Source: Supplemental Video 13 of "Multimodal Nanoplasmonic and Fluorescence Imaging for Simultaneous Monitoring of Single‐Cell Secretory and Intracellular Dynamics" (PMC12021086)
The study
The authors image single living cells on a gold nanohole sensor that detects secreted molecules without labels, combined with fluorescence and bright-field imaging of the same cell.

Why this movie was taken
It belongs to the cell cycle application. A single rat IgM-producing B2A2 hybridoma cell, stably transduced with the PIP-FUCCI cell cycle reporter, sits in an open-top microwell (150 µm diameter) on a sensor coated with anti-IgM antibody. This single panel is the computed IgM map; the reporter channels are in other movies. Colour shows the change in sensor signal since the first frame, attributed to IgM captured on the surface (brighter is more; 0 to 3500 a.u. in the matching figure). The thin white line is the cell boundary, segmented from bright-field. Pixels the cell has covered so far are masked out, so black there does not mean no IgM. The dashed circle is not explained; it is probably the microwell edge. Frames are 15 min apart for 20 h; the clock is in minutes. No scale bar.

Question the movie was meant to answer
Where and when does captured IgM signal appear around the cell, and how does its amount and distribution change over time?

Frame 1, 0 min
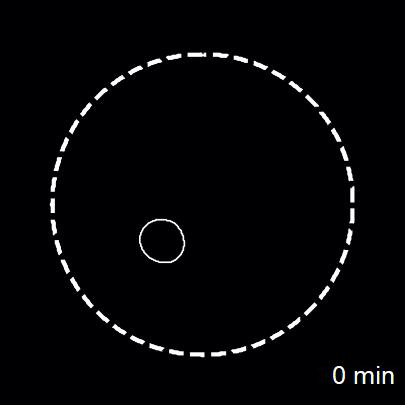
A single B2A2 hybridoma, an antibody-secreting B-lineage cell fused to a myeloma partner, sits off-centre in its microwell and is about to report its own secretion. In such cells generally, IgM heavy and light chains are made and assembled in the ER, mostly into pentamers of nearly a megadalton, then pass through the Golgi and leave by constitutive exocytosis. The released IgM diffuses away, and anti-IgM on the gold nanoholes should catch part of it. The map therefore records IgM accumulated at the surface, set by secretion, diffusion, capture and any unbinding, and its slope is closer to secretion rate than its brightness. Because hybridomas keep cycling, 20 h may be long enough to include growth or division. This panel does not show the PIP-FUCCI phase, but the companion reporter movies of this cell start with what is probably the PIP-degron signal high and geminin nearly absent, the G1/G0 pattern (PMC11564245).

At 0 min the cell is rounded and smooth in outline, as expected for a weakly adherent lymphoid cell. The companion bright-field movie places the dashed circle inside the well wall, at about 80% of its radius, so a 150 µm well makes the cell about 18 µm across. The dark surroundings are the zero reference by definition, so they do not show that the cell is silent or the surface free of IgM.

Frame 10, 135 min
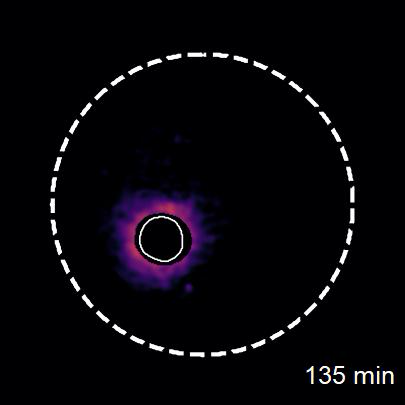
The hybridoma is secreting IgM, and the antibody-coated surface is capturing it mostly beside the cell. Broken patches flicker at 15–30 min, a faint halo surrounds most of the cell from about 45–60 min and builds slowly to 120 min, and then the summed deposit jumps about 2.6-fold by 135 min, reaching roughly 9–12 µm beyond the cell. So abrupt a step on every side at once is probably partly a baseline shift, so it does not by itself show faster secretion.

Free IgM should diffuse that distance in seconds, so the halo's growth over hours is not a diffusion front. More likely, a small source feeds the nearby surface most strongly, while farther IgM is diluted or lost through the open top. The darker far surface may still hold some IgM below the display threshold.

From 75 min the deposit surrounds the cell but is two to four times weaker on one flank until 120 min, and more even at 135 min. Uneven capture or sensor response could cause this, so polarised secretion is not established. The cell stays single, with no visible division. In the companion reporter movies of this cell, the presumed PIP-degron signal collapses between 75 and 105 min, the mark of S-phase entry (PMC11564245), so the early halo builds across that transition.

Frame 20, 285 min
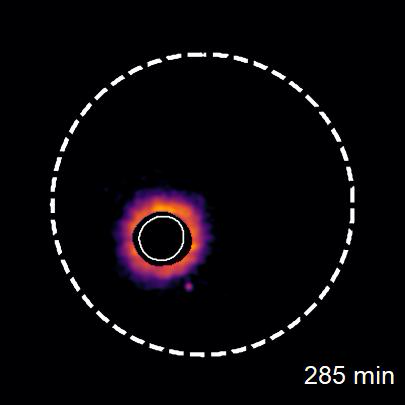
The hybridoma keeps secreting IgM, and the antibody-coated surface beside it keeps accumulating it: the halo strengthens markedly while its outer edge hardly moves. The reading first sags by about a third from 135 to 165 min, then recovers by 180 min. Tightly bound IgM should not leave and return so fast, so the 135 min peak probably included a baseline step. The deposit then builds clearly through 255 min and is nearly level at 285 min, too briefly to call a plateau. Secretion may have sped up after 180 min, but baseline drift could also bend this curve.

Capture sites near the cell are apparently not saturated over most of the interval, since filled sites would flatten the rim and send more IgM outward. Instead, the gradient steepens within about 11–12 µm of the cell, as expected if nearby antibodies take up IgM efficiently while the rest is diluted or escapes. The faint outer haze at 135 min is gone by 165 min, so it was probably background too.

All sides fill, with one flank persistently brighter from about 195 min. The cell, still single and rounded, shifts within its masked footprint, so polarised secretion remains unproven.

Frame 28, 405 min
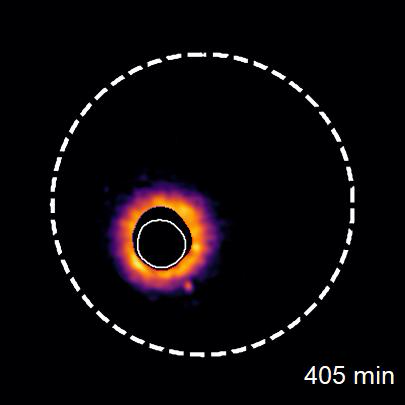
The hybridoma is accumulating IgM on the surface faster than in the preceding hours: the levelling at 285 min was not a plateau, and the summed deposit more than doubles by 405 min. The climb comes as a sawtooth, with a jump at 300 min, a drop at 315 min and another jump at 330 min. These swings are shared by all sides, so they are probably baseline noise on a steady rise. Faster secretion is the simplest reading, although slow drift is not excluded.

The deposit now forms a strong, more even ring, and its visible edge lies about 2–3 µm farther out. Continued capture everywhere would carry outer sites above the display threshold, so this needs no new wave of IgM. The inner band is still brightening, so the nearest antibodies are not clearly saturated.

The cell, still single, widens: its outline area is about 15% larger than at 285 min, through growth or flattening. It shifts about 3 µm by 390 min and about 4 µm back by 405 min, probably by rocking or weak crawling. The rim it approaches at 390 min dims while the rim it leaves brightens. A closer IgM source would do the opposite, so the cell's optical influence on the sensor is more likely.

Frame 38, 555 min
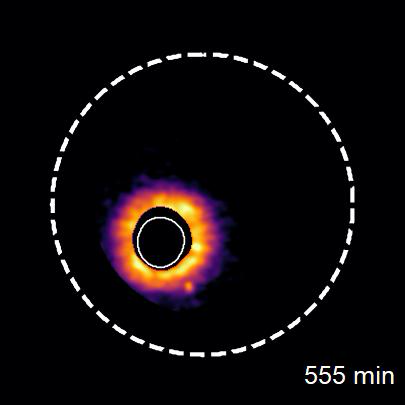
The hybridoma keeps secreting IgM, but the captured deposit now grows more slowly overall: it is level to 435 min, then climbs to 540–555 min, for a gain of nearly half. The slowing is confined to the inner rim, whose rise halves, while sites about 8–12 µm beyond the footprint gain faster than before. That outward shift suggests partial filling of nearby antibodies while IgM keeps arriving, although the rim still brightens, so its sites are not full. The visible edge moves out about 2–3 µm, consistent with outer sites continuing to bind.

The brightest patches stay fixed on the sensor while the cell shifts, so they probably mark local differences in capture or sensor response rather than secretion hot spots on the cell. The lower flank, which faces the nearer well wall, dims by 435 min after the cell moves away and brightens when it returns at 465 min. Stably bound IgM should not reverse like that, so the cell's optical influence may contribute. The deposit's sharp edge on this side is an arc nearly concentric with the well, which suggests an analysis cutoff, not a limit of spread. The cell remains single, with its outline area nearly unchanged over this interval.

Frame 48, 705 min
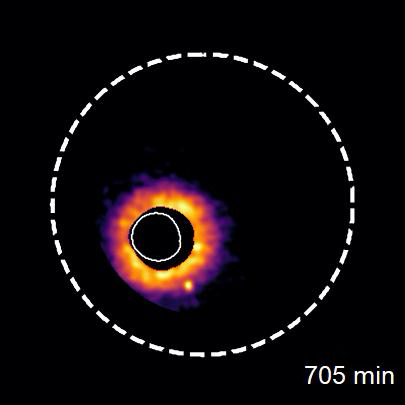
The hybridoma adds little detectable IgM to the surface over this interval: the inner deposit stays near its 555 min level, while the outer fringe gains slightly, about 9% in the summed signal. If secretion had continued unchanged and nearby antibodies had simply filled, more IgM should have bound farther out. The weak outward growth therefore fits slower secretion better, perhaps with some local filling, although baseline drift or unbinding could hide continued capture.

The lower flank dims when the cell moves away at 600 min, brightens when it returns at 630 min, and fades again at 645 min as the cell shifts sideways. This repeat strengthens the idea that the cell optically influences nearby readings. An isolated spot at the deposit's edge flashes once at 600 min, then brightens steadily and holds. The companion bright-field movie shows a particle or blemish there from the start, so the spot is probably local to that object rather than a packet of secreted IgM.

The cell deforms briefly at 600 min and makes two 3 µm shifts between 675 and 705 min, but stays single. In the companion reporter movies, the presumed PIP-degron signal starts to return over these hours while geminin keeps rising, so the slowdown probably coincides with the end of S phase (PMC11564245); one cell cannot show cause.

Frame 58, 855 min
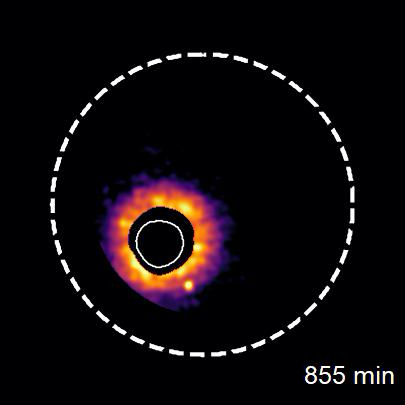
The hybridoma adds almost no detectable IgM to the surface: the deposit's inner level and outer edge stay close to those at 705 min, extending the slowdown that began around 555 min. Filled sites near the cell alone would not explain this, because continued secretion should still load emptier antibodies farther out. Reduced secretion is a likely explanation, but loss of capture activity across the surface, unbinding balanced by new capture, or baseline drift could look the same. The deposit's persistence suggests little net loss, consistent with multivalent IgM binding tightly. Meanwhile, in the companion reporter movies of this cell, the presumed PIP-degron signal doubles with geminin present, as in passage from S into G2 (PMC11564245).

The cell stays single but becomes restless, shifting by up to about 4 µm between frames. At 765 min it pushes out a broad bulge beside a dented flank, and is round again by 780 min, probably a brief cortical protrusion rather than division. It moves onto the lower inner rim by 735 min, which removes that strip from the map by masking, not by IgM loss. The adjacent flank brightens then and at 750 min, fades by 765–795 min, and brightens and fades again as the cell rocks toward and away from it, favouring an optical influence over reversible capture.

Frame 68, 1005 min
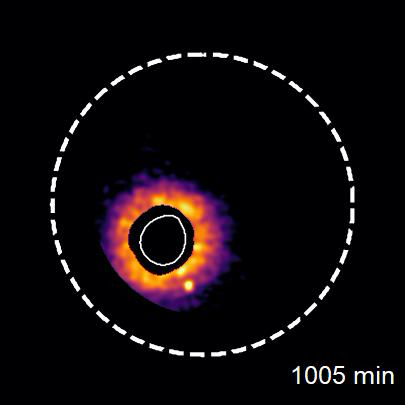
The hybridoma still adds little detectable IgM to the surface. Most of the ring holds its 855 min level, and only the outer fringe extends slightly, so the slowdown has now lasted several hours. That faint outward gain suggests some secretion continues at a low rate, but it is close to the noise. Low secretion balanced by unbinding, or lost capture activity, remains possible. The patches farther from the moving cell persist almost unchanged, as expected for tightly held multivalent IgM.

The cell shifts about 3 µm away from its lower flank between 885 and 900 min, and that flank's inner band dims at once. The opposite flank, which the cell approaches, does not brighten. Simple proximity therefore does not explain the effect, and any optical influence is probably directional.

The outline flattens on one side at 930 min and is slightly angular at 1005 min; the companion bright-field movie shows the cell body itself taking these shapes, so this is probably cortical remodelling. The cell stays single, with no sustained elongation or furrow to indicate division.

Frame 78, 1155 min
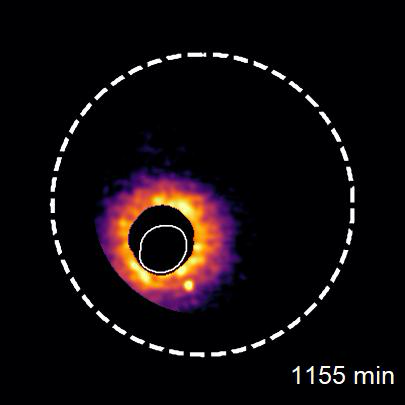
The hybridoma is again adding detectable IgM to the surface, after hours of near standstill. The deposit creeps up slightly through 1080 min, rises by 1095–1110 min and is strongest at 1155 min, about a quarter above its 1005 min sum. Most of the gain is outside the inner rim: the band about 8–12 µm beyond the footprint rises by nearly half, while the rim beside the cell gains under a tenth, and the fringe extends by up to about 3 µm. Renewed or faster secretion is a plausible cause, with nearby antibodies partly filled and outer ones still free, so the surface has not generally lost capture activity. Baseline drift is not excluded, since faint patches well outside the deposit also strengthen.

Between 1125 and 1155 min the cell shifts about 3 µm toward its lower flank, and the adjacent inner rim brightens sharply, repeating the position-dependent effect. The opposite upper flank brightens as the cell retreats, but that may be positional too, so the outer deposit, away from the moving cell, is the better evidence of new capture.

The cell remains single and rounded, without clear growth or a furrow. In the companion reporter movies of this cell, the presumed PIP-degron and geminin signals are now both high, the G2 pattern (PMC11564245), so the upturn probably falls in G2.

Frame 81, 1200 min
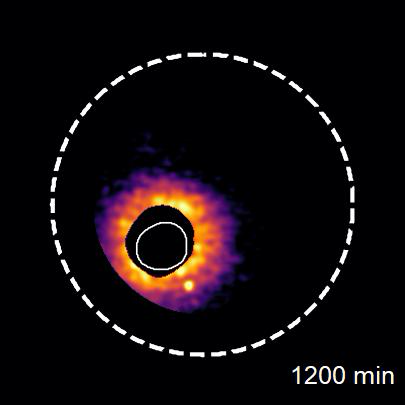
The hybridoma ends the 20 h recording with its captured IgM nearly level: the ring's brightness and outer edge stay close to those at 1155 min, so the recent upturn does not clearly continue. Forty-five minutes is too short to tell a pause in secretion from slow capture hidden by noise.

The cell jumps about 3–4 µm toward one side between 1170 and 1185 min, then moves back by 1200 min. The adjacent lower flank stays bright while the cell is close and dims slightly when it leaves, whereas the opposite flank nearly holds its level. Part of the 1155 min brightening on the lower flank was therefore probably positional, while the steadier flank better represents bound IgM.

Over the whole record, detectable IgM accumulated mainly within about 16–17 µm of the cell's footprint, quickly at first, then slowly with a late rise mostly in the outer part of the deposit. This suggests variable secretion with some filling near the cell, but baseline drift remains possible. The cell never visibly divided, and the ring gives no firm evidence of polarised release. The companion reporter movies still show the G2 pattern, so the cell probably had not entered mitosis.

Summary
A single rat IgM-producing hybridoma releases antibody into an open well, and anti-IgM on the gold surface catches part of it. The map is therefore a running deposit, and its slope tracks secretion only if capture and baseline stay stable. In such cells generally, assembled IgM leaves by constitutive exocytosis.

A faint halo of captured IgM appeared by 45–60 min and stepped up sharply at 135 min, partly through baseline. It rose fastest between 285 and 405 min, when the summed signal more than doubled, then gained nearly half again by 555 min. The rim beside the cell then stayed almost level. The whole deposit changed little from 705 to 855 min, crept outward to 1080 min, rose by 1095–1155 min, mostly in its outer part, and was nearly level to 1200 min. Slower secretion with some filling near the cell is a likely cause of the lull, but binding balanced by release, or drift, could mimic it.

The cell stayed single, rocking or crawling by a few micrometres, and briefly bulged at 765 min. Its shifts reversibly changed the reading on its lower flank, so that signal is not purely bound IgM.

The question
This movie answers partly. Captured IgM appears around the whole cell, strongest near the edge of its masked footprint and fading outward. Bright-field of the same cell shows that the dashed circle lies inside the well wall, so distances here are scaled to the wall. The 285 min ring reaches roughly 8–10 µm beyond the mask. By 555 min it is brighter and reaches about 13–15 µm, it is similar at 1005 min, and by 1200 min it reaches about 16–17 µm. Growth was thus mostly early, then slow, with a late outward gain.

Absolute amounts, deposit under the cell and secretion rate remain unresolved. The smooth cutoff on one side, fixed and nearly concentric with the well, probably truncates the deposit there. Polarised secretion is not shown.

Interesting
1. The timing lines up with the cell cycle. In the companion reporter movies of this same cell, the presumed PIP-degron signal is lost at 75–105 min, returns gradually from about 600 min, and is high together with geminin at the end. That pattern marks G1, S, then G2 (PMC11564245). The fast rise thus falls in S, the lull spans the S-to-G2 passage, and the late rise falls in G2. The cell's outline area grew about 20%, mostly between 285 and 555 min, without division; growth or flattening could explain it. Confidence is moderate for the phases and low for any causal link, because this is one cell. Many cells aligned to S entry would test it.

2. The inner rim levelled by about 555 min while the outer deposit more than doubled by 1200 min, so nearby antibodies were probably partly filled. The outer gain also slowed for hours before recovering, so filling alone does not explain the lull. A plateau followed by a further rise was also seen in 17 of 58 secreting IgG hybridoma cells on a related sensor (PMC10365996). Confidence is moderate for the lull and low for its cause. Tests include adding known IgM afterward to check free capacity, using empty-well controls for drift, and blocking secretion with brefeldin A.

3. The lower flank brightened and dimmed as the cell approached and retreated, while some other flanks did the opposite. This is too reversible for tightly bound IgM. The cell may refract light or alter the local refractive index; shed weakly bound material is possible. I am fairly confident it is not stable capture. A non-secreting cell, or a surface without anti-IgM, would separate these causes.

